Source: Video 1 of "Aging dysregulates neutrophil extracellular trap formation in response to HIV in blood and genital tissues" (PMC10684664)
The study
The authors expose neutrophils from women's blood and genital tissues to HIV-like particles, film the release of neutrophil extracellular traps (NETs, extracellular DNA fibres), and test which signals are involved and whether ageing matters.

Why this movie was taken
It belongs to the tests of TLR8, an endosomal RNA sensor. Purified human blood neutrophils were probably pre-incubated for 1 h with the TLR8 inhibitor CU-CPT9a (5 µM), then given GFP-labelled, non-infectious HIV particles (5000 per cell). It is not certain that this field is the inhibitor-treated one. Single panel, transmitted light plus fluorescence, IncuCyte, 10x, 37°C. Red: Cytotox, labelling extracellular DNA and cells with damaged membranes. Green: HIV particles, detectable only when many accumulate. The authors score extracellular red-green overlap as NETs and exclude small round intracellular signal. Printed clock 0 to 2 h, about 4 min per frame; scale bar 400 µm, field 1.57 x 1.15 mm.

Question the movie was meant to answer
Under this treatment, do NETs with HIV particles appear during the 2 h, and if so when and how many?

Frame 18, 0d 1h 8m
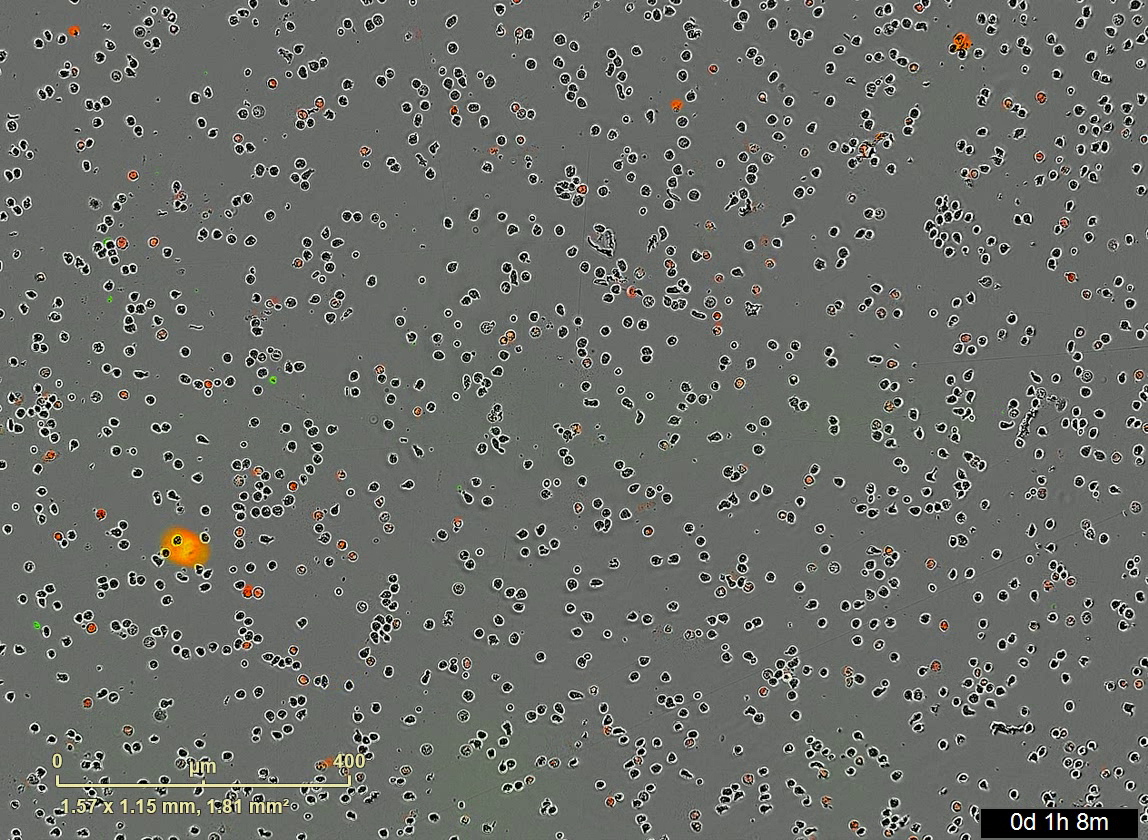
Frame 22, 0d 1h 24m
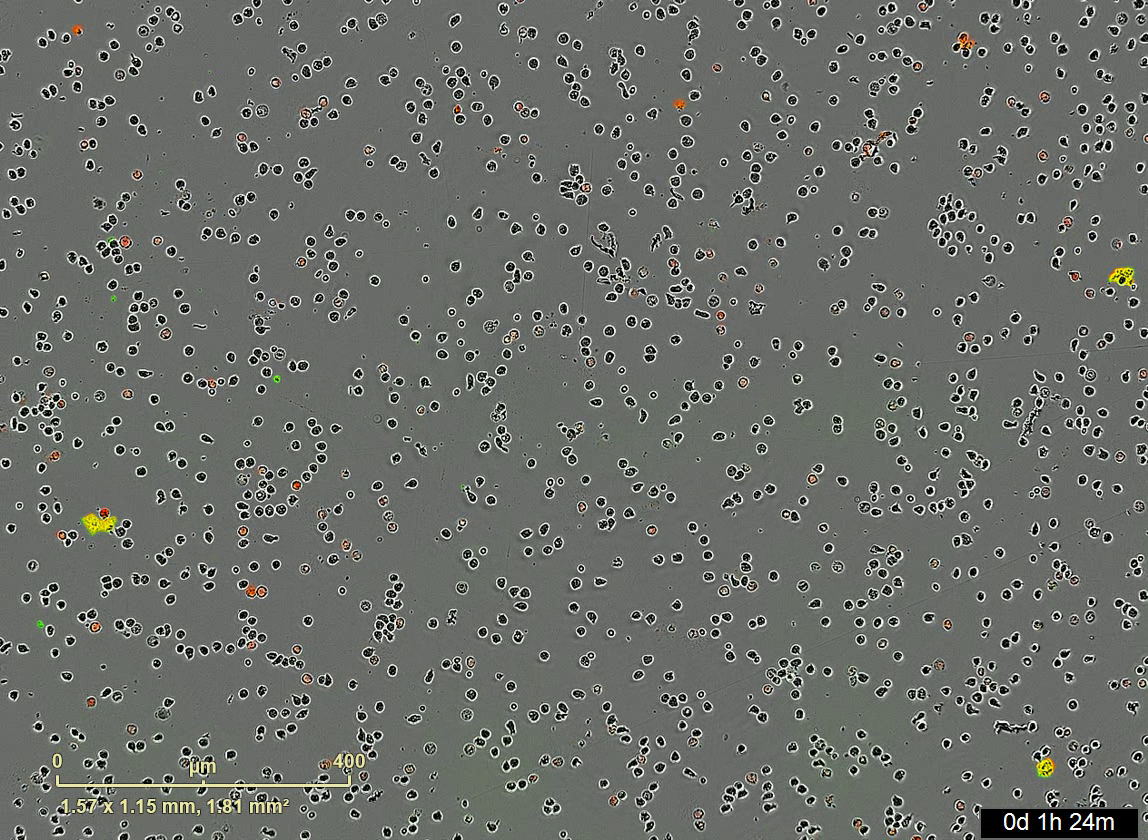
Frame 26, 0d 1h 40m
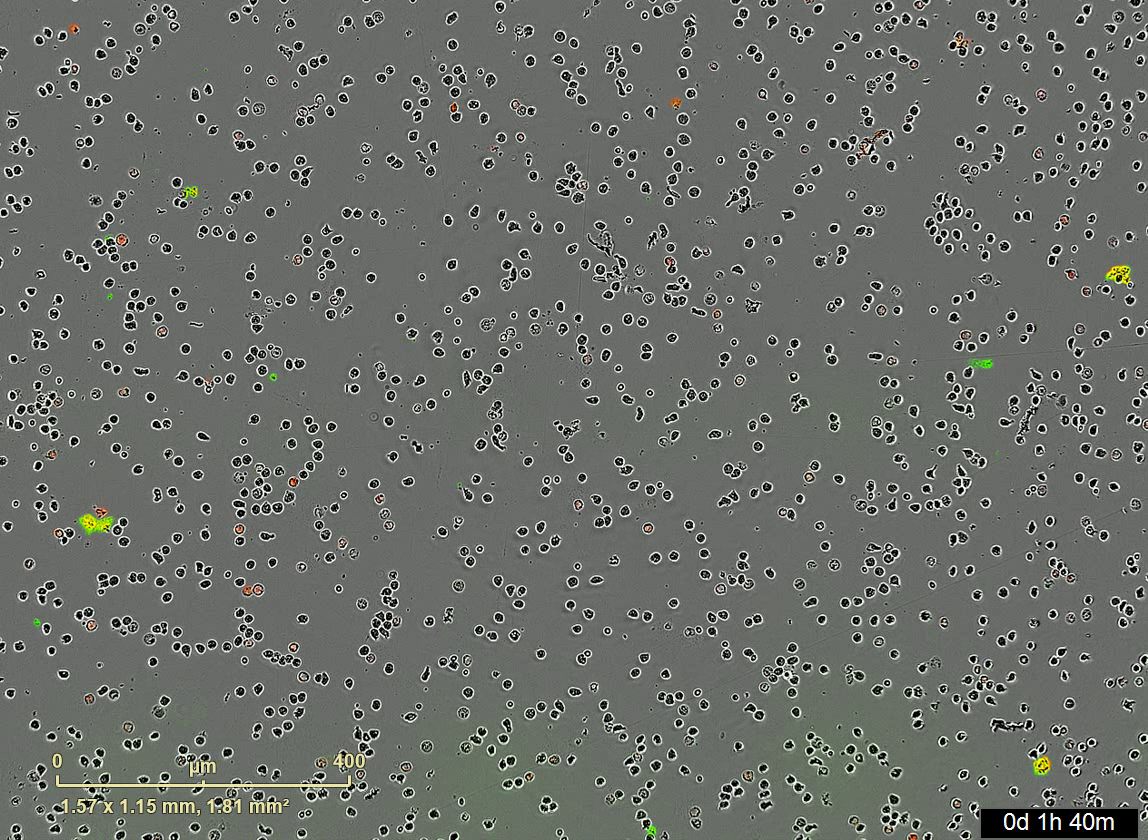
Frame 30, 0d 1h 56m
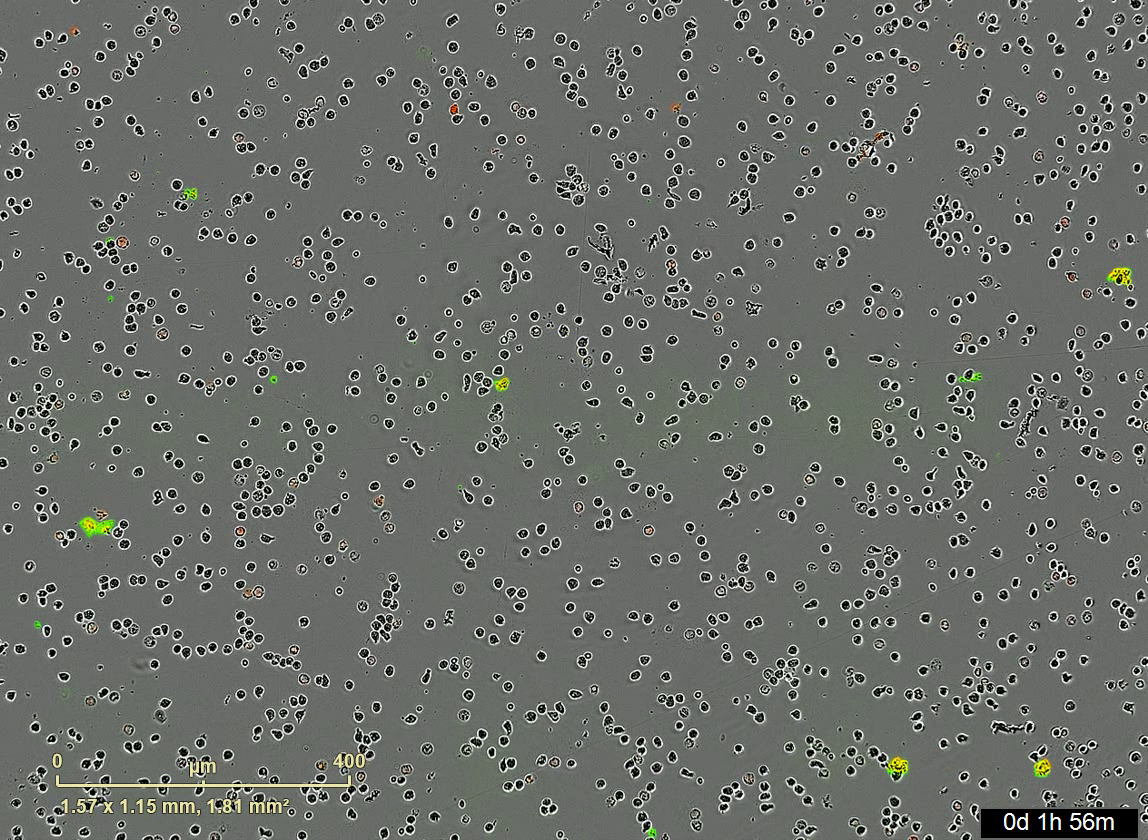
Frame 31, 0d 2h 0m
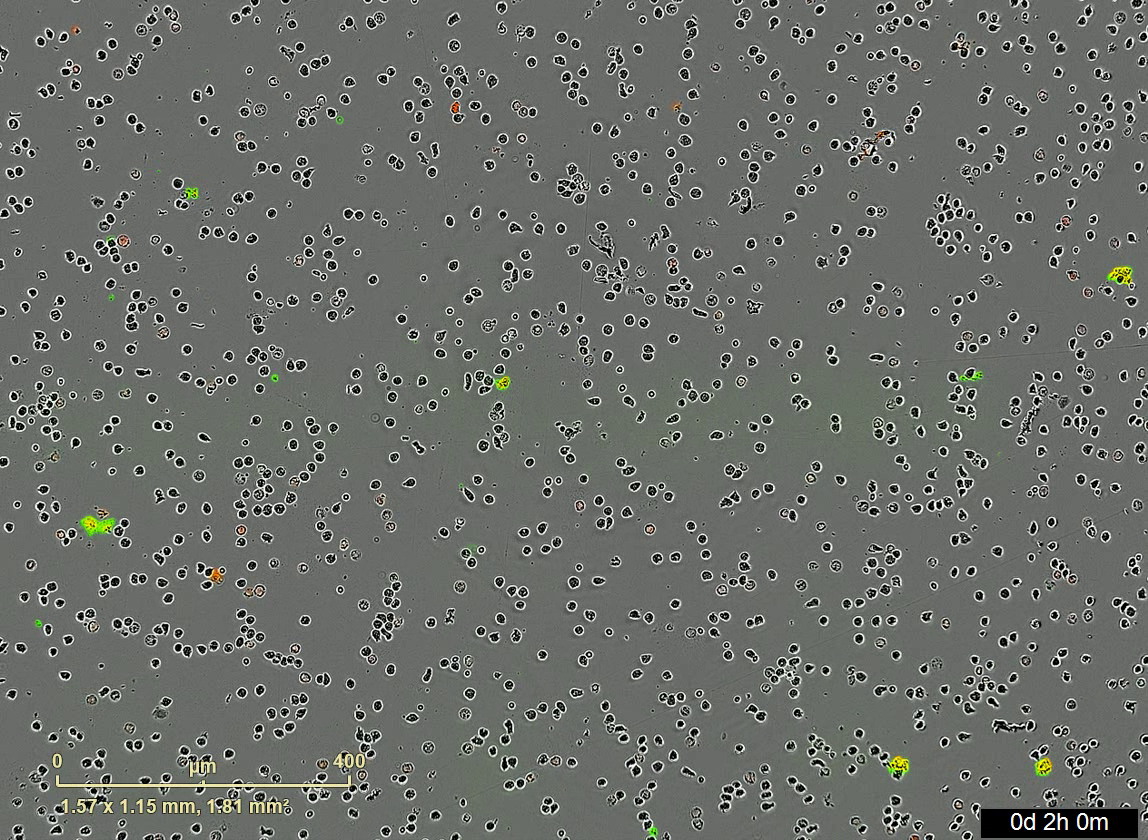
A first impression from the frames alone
Large DNA- and particle-bearing aggregates land ready-made from about 1 h, after a gap in large arrivals. Seen: faint even discs carrying both Cytotox and GFP appear out of focus. Within 4-8 min they become compact masses tens to hundreds of µm away, among neutrophils that neither swell nor permeabilise. No comparable mass lands in the first hour, then three land between 1 h 8 min and 1 h 16 min, and more follow. Established: larger bodies of the same material sink faster, so large aggregates present from the start would be expected early in still medium. Inference: the late timing suggests that DNA and particles co-aggregate in suspension during the first hour, are shed as NETs elsewhere in the well, or are held up by convection. These masses would count as NETs under the overlap criterion although no parent cell is seen.

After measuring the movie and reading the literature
Most counted 'NETs' drift in already formed
In this film about 97% of the area that would be scored as HIV-trapping DNA nets at 2 hours lies in seven clumps, six of which were seen elsewhere or out of focus minutes before they came to rest, so the late rise records clumps landing in view and not release by the cells beneath them.

What cannot be settled comes first: no film has particles and dye without neutrophils, none has a NET marker or z-stack, so what these bodies are is untested. The agreement with the published curve is also mixed.

What is seen is firm. From 1h04, bodies carrying DNA dye and HIV-particle fluorescence appear, mostly blurred, away from any responding cell and then come to rest. Of seven that settle between 64 and 120 min, six were seen 42-370 µm from their resting place beforehand; one was not. Cells at five checked sites looked ordinary and did not gain red signal, although fading dye weakens that check at three sites.

These bodies are nearly the whole readout. At 2 h they hold 1,427 of 1,477 red-green overlap pixels (97%); the six seen displaced hold 80%. In Video 2, two of three bodies were displaced by over 100 µm and hold 99%. In Video 6, both bodies tracked had moved about 140-155 µm. The overlap mask would score each as a NET, although the cells beneath did not visibly make it.

The first reader's gap is weaker. Four large double-positive masses all rested after 64 min (p about 0.05), but red-rich bodies came earlier, and Videos 2 and 6 show no such gap. The reader's preferred cause, co-aggregation during the first hour, remains open: defocus gives minimum sinking rates of 0.1-0.5 µm/s for three of four bodies, too slow to fall an assumed 3 mm in 2 h, so they began lower, formed late, sank faster or were carried by convection.

Fig. 2A plots an inhibitor curve that is low until about 1h04 and then climbs. All six of its larger rises fall in frames with a body sighted or settling. Yet stricter timing gives three or four of six, some arrivals cause no rise, and frame-to-frame changes correlate only weakly (p 0.07). Video 2 does not follow the curve cited with it. I put the match at 80%.

The paper describes the curve as delayed NET release; I found no passage on settling. Its multi-donor inhibitor results are not overturned by two or three fields and argue that cells contribute somehow. NETs shed elsewhere in the well would satisfy both. Stock or debris DNA is the main rival, because the drawn control lacks particles and cannot score overlap.

The nearest opened paper, on nanoparticle-NET co-aggregates, makes the kind of event familiar. New here is the count: in two films, most scored area was seen arriving ready-made.

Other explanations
Origin of the bodies (A-C overlap; none tested):
A. NETs shed elsewhere in the well and carried in, about 45%. For: confocal shows histone H3 on HIV-DNA structures (Fig. 1B); BAPTA, dynasore and TLR inhibitors lower NET area in some windows (Figs 2, 3G, 5G), which cell-independent debris would not readily explain. Against: no release event was found at five checked sites.
B. DNA-bearing clumps from the particle stock or from cell debris that bind particles, about 35%. For: stocks are transfection-made and ultracentrifuged, and the VLP paragraph mentions no DNase step or cell-free control; Cytotox-positive extracellular clumps exist at 0 min; the drawn control has no particles, so overlap is zero by definition (Fig. 1C). Against: the inhibitor effects listed under A.
C. Co-aggregation in suspension during the first hour, about 20%. For: several late bodies are greener than early red-rich ones; minimum sinking rates of three of four bodies are too slow for a start at the top. Against: Video 2 has large arrivals by 16 min.
D. Release in place by a neutrophil below: about 3% for the six displaced bodies; not excluded for m3. Against; the 4-min interval and fading red limit this.
E. Imaging artefact: about 1%. Persistent in two channels, three films.

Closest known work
Nearest opened: PMC6176021 (by keyword): iron oxide nanoparticle agglomerates and NETs form co-aggregates, and the authors shook the tubes to prevent passive sedimentation. Same: particle-DNA co-aggregates and awareness of sedimentation. Different: no virus particles, and no arrival time read as release time in the passages seen.
PMC10684664 (opened): the same data; timing plotted as release.
PMC9406757 (by keyword): same group and overlap assay, unstimulated controls; no settling or cell-free control in the passages found.
PMC5529471 (by keyword, no match): live NET quantification.
Not opened, abstracts only: PMC3012653 (sedimentation delays dose to cells), PMC4221155 (cell-free versus anchored NETs in vivo).
Left as new: the count that most overlap area in two films of this assay belongs to bodies seen arriving from elsewhere.

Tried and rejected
Went against my reading: frame-to-frame change correlation with Fig. 2A (p 0.07 and 0.15) and the in-focus-frame step test (3 of 6, p 0.31); Video 2 not following its Fig. 2A curve; m3 and one Video 2 body not displaced; signal not conserved on landing; minimum sinking rates too slow for a start at 3 mm in three of four bodies; the hour gap absent in Videos 2 and 6. Withdrawn from my first version: that every step of the published curve is shown to be a landing, that the field is 95% certain, and that fall time alone explains the lag. Local release was looked for and not found, with low sensitivity at m3-m5. Bleaching of red was not tested.

